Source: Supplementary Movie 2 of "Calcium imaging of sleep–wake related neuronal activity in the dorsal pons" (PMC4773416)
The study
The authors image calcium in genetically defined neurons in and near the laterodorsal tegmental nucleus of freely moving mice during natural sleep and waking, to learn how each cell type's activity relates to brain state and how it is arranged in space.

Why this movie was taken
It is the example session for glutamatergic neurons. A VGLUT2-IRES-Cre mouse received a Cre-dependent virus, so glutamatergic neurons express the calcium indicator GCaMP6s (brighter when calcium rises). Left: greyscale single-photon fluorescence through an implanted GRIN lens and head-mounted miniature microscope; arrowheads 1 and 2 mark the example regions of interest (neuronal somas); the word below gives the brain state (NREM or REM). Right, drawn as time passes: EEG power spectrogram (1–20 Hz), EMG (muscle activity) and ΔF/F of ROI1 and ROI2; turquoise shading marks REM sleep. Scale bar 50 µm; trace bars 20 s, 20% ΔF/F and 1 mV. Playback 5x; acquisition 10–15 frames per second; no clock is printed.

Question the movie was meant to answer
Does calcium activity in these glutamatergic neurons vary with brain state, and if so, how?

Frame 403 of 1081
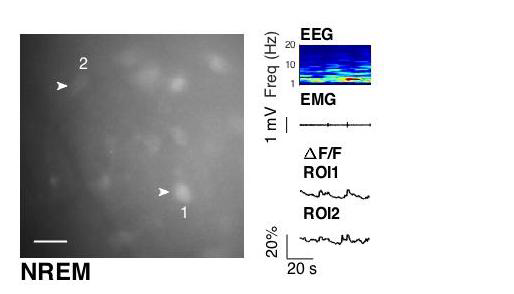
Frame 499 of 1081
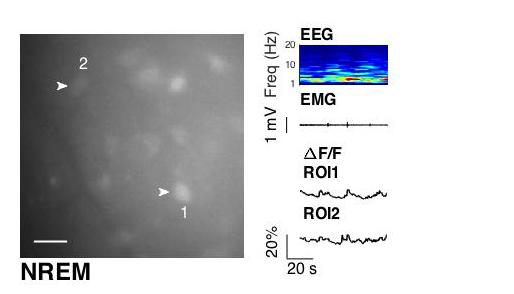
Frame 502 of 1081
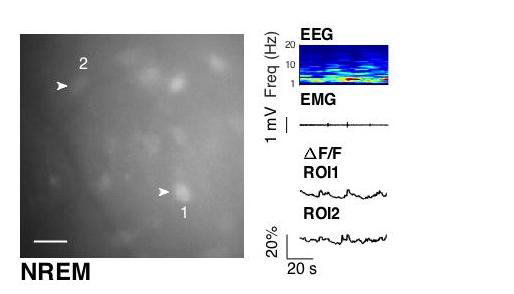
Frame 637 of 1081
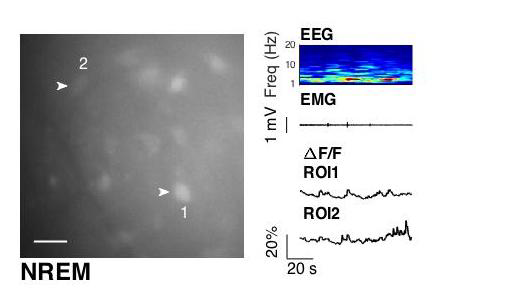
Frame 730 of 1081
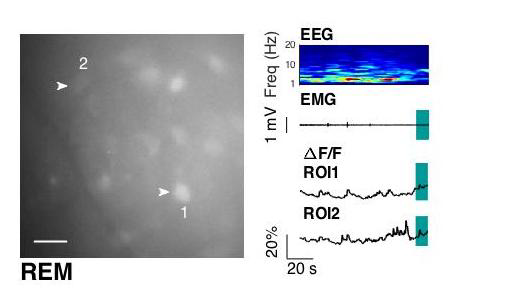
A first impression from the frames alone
Neuron 2 fires a growing cluster of bursts in the last NREM seconds, then falls silent before REM is scored. Frames: ROI2 creeps upward, carries several brief peaks about 70-82 s into the session, reaches about 15% ΔF/F as its soma contrast doubles, and returns almost to baseline roughly 6 s before REM shading. The field and neuron 1 stay nearly flat and the EMG is quiet. The bursts grow as delta eases. Later in REM it has one clear bout of its own, no larger than these. Inference: the cell may be engaged in the NREM-to-REM transition, in a burst-then-pause pattern, unlike a simple REM-on or NREM-off cell. One isolated NREM event at about 32 s shows that it also fires without a transition.

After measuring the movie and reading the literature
Pontine neuron bursts just before REM sleep begins
In the one recorded passage from NREM into REM sleep, 1 of 15 measured glutamatergic somas gave three clear calcium bursts (and a doubtful fourth) in about 10 seconds, ending 8 seconds before REM was scored; the bursts are real, but their link to the transition and any active pause are untested.

The needed test, many REM entries completed and failed, cannot be run: the movie holds one entry, and the other movie, of GABAergic cells, holds none. A chance test that could be run is equivocal. Counting four bursts, the cluster has P 0.014; counting only the three clear ones, P 0.11. The fourth, at frame 571, fails a step test and shows nothing at the soma in its onset map.

What is seen is solid. Neuron 2, a dim soma at the dark edge of the field, brightens in steps at frames 531, 551 and 603, the last doubling its contrast. The changes have the shape of the soma, the image does not move, and two cell-free patches give no events. The cluster lasts about 10 s and ends about 8 s before REM is scored; signal is at baseline about 5.5 s before. Only 1 of 15 somas has three or more events in this window; 11 have none.

Three points of the description change. The growth holds for the three clear bursts but not if 571 is counted. Neuron 2 is not alone: a soma about 165 um away rises in the same sampled frame as the largest burst, and more weakly at 795; that soma also makes a three-event cluster in REM. And no pause is demonstrated: the cell merely rests at baseline from before the label until a single bout 18 s into REM, without dipping lower.

The printed ROI2 trace looks active through REM, but there it follows the field and neuron 1 (r 0.60, 0.84), not local contrast (-0.17). Residual neuropil is a likely reason, but this is inferred. The authors discuss and partly correct contamination, and their population result is not in question.

The timing has an ordinary reading. Delta was falling and theta/delta rising through the cluster, so it lies in the intermediate stage before REM. P-waves are known there (PMC10318054) and grow more frequent toward REM (PMC6996931). No P-wave was recorded here, so cause and mechanism are untested.

The paper reports the population rise before REM and prints this cluster in the movie without comment. Its per-cell transition plots are averages. I found no description of this pattern in an identified glutamatergic cell, though one key unit study could not be opened. This remains one cell at one transition: real bursts, modest interest, chance not excluded.

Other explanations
1. Chance cluster of a cell firing sparsely in any state (about 33%). For: P 0.11 with only the clear events; single events at 239 and 795; one transition; window chosen after viewing; (178,135) also clusters, but within REM. Against: P 0.014 with 571 and 3.6 SD raised mean.
2. A distinct transition cell with burst then inhibitory pause (about 9%). For: cluster, then baseline into REM. Against: no dip below baseline at 625-785 after background regression; gaps of 5.5 or 26 s are ordinary for a cell whose other gaps are tens of seconds.
3. Artefact (about 3%). For: single-photon imaging, dim cell at the vignette edge next to a drawn arrowhead. Against: no shift, soma-shaped maps at three events, 2 of 2 cell-free patches empty. The lower local contrast after frame 830 (about -2) may be over-subtraction or slow drift; it is not credited as inhibition.

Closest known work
Nearest: PMC6996931 (Tsunematsu 2020, opened in passages). Same: mouse brainstem including LDT; phasic P-waves, isolated in NREM, gradually more frequent across NREM-to-REM, with synchronous unit firing. Differs: cells not identified as glutamatergic; P-waves are most frequent in REM.
PMC4773416 (source, opened): same cells, population rise before REM; no burst-then-quiet cell described.
PMC10318054 (opened in passages): P-waves in intermediate sleep; medullary CRH cells rise through it. Differs: medulla, photometry, REM-active.
PMC13270127 (opened in passages): midbrain and pons units; a component rises before REM; 5.26% of units (c1-c2+) fire most in NREM. Differs: slow component, no cell type.
PMC10485565 (opened in passages): P-waves 0.09 Hz NREM, 0.36 Hz REM; field events.
Not openable: PMC3965793. Sakai 2015, cited in PMC13270127, not read. Precedent in these may exist.
LEFT AS NEW: only a single-cell calcium example in one VGLUT2 neuron, quiet at scored REM onset.

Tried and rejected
Movement and repeated frames. Whole-field change as cause. Subtraction factors 0.66, 0.8, 1.0: 603 stays the largest event. A pause by inhibition. Late-REM suppression of neuron 2: bright somas (143,82) and (178,83) also decline. Strict chance test without 571: came out against the cluster (P 0.11). Not used: decay fits (half-times 0.85 to 5.35 s, unstable); printed traces before about frame 240, spoiled by label text, and therefore the NREM correlations with them.

